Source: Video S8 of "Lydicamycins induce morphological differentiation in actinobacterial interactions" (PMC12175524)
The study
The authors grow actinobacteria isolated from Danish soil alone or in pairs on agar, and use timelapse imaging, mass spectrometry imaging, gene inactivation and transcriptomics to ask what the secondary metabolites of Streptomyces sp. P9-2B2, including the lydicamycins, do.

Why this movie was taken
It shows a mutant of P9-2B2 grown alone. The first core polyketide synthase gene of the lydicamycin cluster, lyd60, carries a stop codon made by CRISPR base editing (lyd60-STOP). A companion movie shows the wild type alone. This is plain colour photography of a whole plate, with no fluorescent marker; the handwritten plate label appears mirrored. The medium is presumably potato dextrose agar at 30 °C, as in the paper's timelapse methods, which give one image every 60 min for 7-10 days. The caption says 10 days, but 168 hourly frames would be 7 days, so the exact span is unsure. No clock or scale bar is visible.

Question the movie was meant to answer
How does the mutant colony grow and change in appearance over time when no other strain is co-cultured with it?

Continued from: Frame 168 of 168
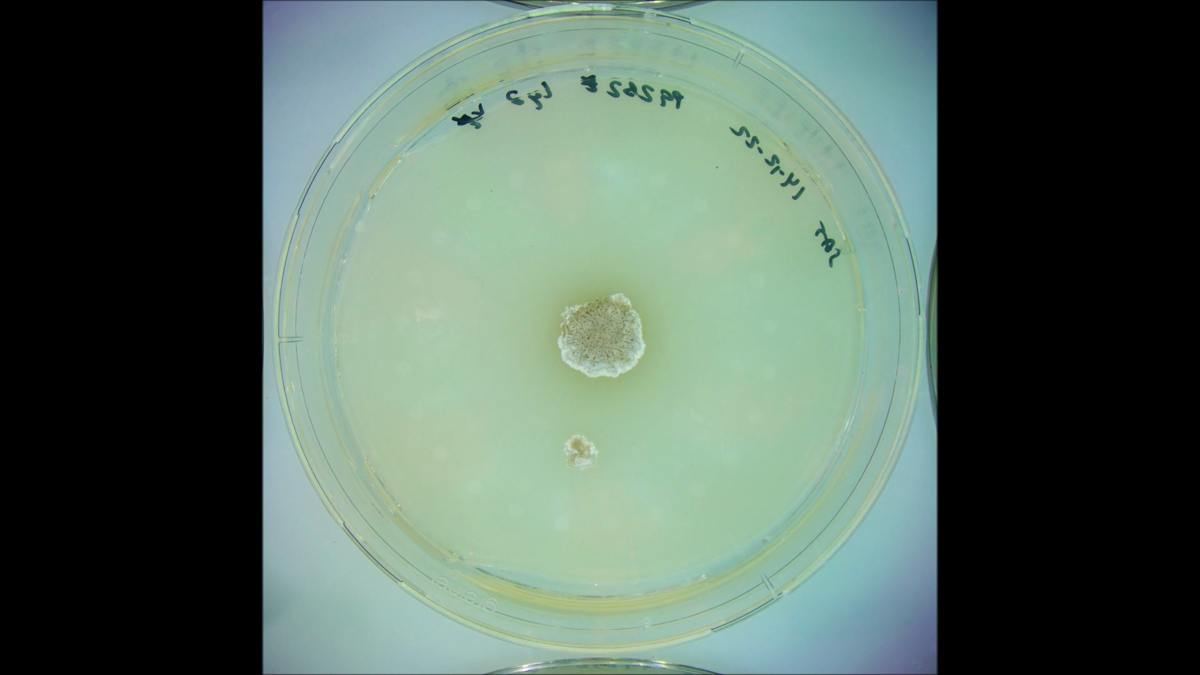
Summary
Streptomyces sp. P9-2B2 feeds through a branching substrate mycelium and later raises aerial hyphae, which in streptomycetes generally form spores. Assuming hourly frames, the lyd60-STOP inoculum was barely visible for about 8 h, then thickened into an opaque lawn by about 21 h, so its spores had germinated and branched. From about 32 h the mat became granular and then wrinkled, probably because crowded hyphae buckled upward, while rim tips advanced slowly, roughly 15-20 µm per hour on a 90 mm dish. A yellowish halo, probably a secreted product, built up gradually and was obvious by about 84 h. Bright points from about 73 h grew into white tufts, probably aerial hyphae, that bordered one side by about 103 h. Spreading slowed to about 10 µm per hour, was slowest at about 104-125 h, then rose to about 20. By 167 h the white rim was broad, the interior ridges had turned grey, and the colony was about 1.6 times its starting diameter. Spores were never resolved. If the movie spans 10 days, times lengthen about 1.4-fold and rates fall accordingly; a likely recording break at frame 105 adds a short, unknown gap.

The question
Grown alone, the mutant changes from a faint spot to a pale lawn (frames 1-43), then a wrinkled tan colony with a deepening halo (64-85), then a lobed colony with a white border that starts on one side, broadens and is followed by a greying interior (104-168). The movie answers clearly how colony size and appearance change. It answers development only partly: aerial hyphae are inferred from white, tufted texture, and sporulation cannot be judged. The wild-type movie looks very different: a smooth lawn spreads and splits into sheets by about frame 22, whitens from the centre outward over about frames 26-33, and ends nearly three times its starting width with a browner halo. The mutant therefore appears slower to spread and to raise aerial hyphae. This single comparison does not prove lydicamycins are the cause, because the wild-type spot was already dense at frame 1 and the edited strain could carry other changes. The movies do not confirm lydicamycin loss; that needs chemical analysis. A small second colony, clear after about frame 50, means the main colony was not strictly isolated.

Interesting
First, the mutant's probable aerial growth starts at the rim, whereas the wild type's starts at the centre. A wrinkled mat with a tufted rim also forms on the lydicamycin-deficient coculture plate, in the colony that is probably this mutant, so the form is unlikely to be peculiar to one plate. I am confident of the contrast, not of its cause. Equal spore counts of wild type, mutant and complemented mutant, with added lydicamycin, would test it.

Second, the white border begins on the side facing the small colony, while the opposite flat edge lags, and the late gain in width first follows that same side. The neighbour might signal or compete, or moisture, inoculum or lighting might differ. The slowing of spread began before the border was clear, so diversion of resources into aerial hyphae is not its only possible cause; aerial hyphae overhanging the edge could also inflate the later gain. Replicate plates with a satellite at different angles, its sequencing, and side-view imaging of the rim would separate these.

Third, the halo precedes the clear white border and keeps darkening, suggesting a diffusible product other than lydicamycins, though agar changes or submerged hyphae remain possible. S. lydicamycinicus, another lydicamycin producer, releases yellow to reddish-brown soluble pigment (PMC7143880). I am fairly confident that something changes in the agar, less so of its identity. Mass spectrometry imaging of halo agar over time, alongside the wild type, could identify it.

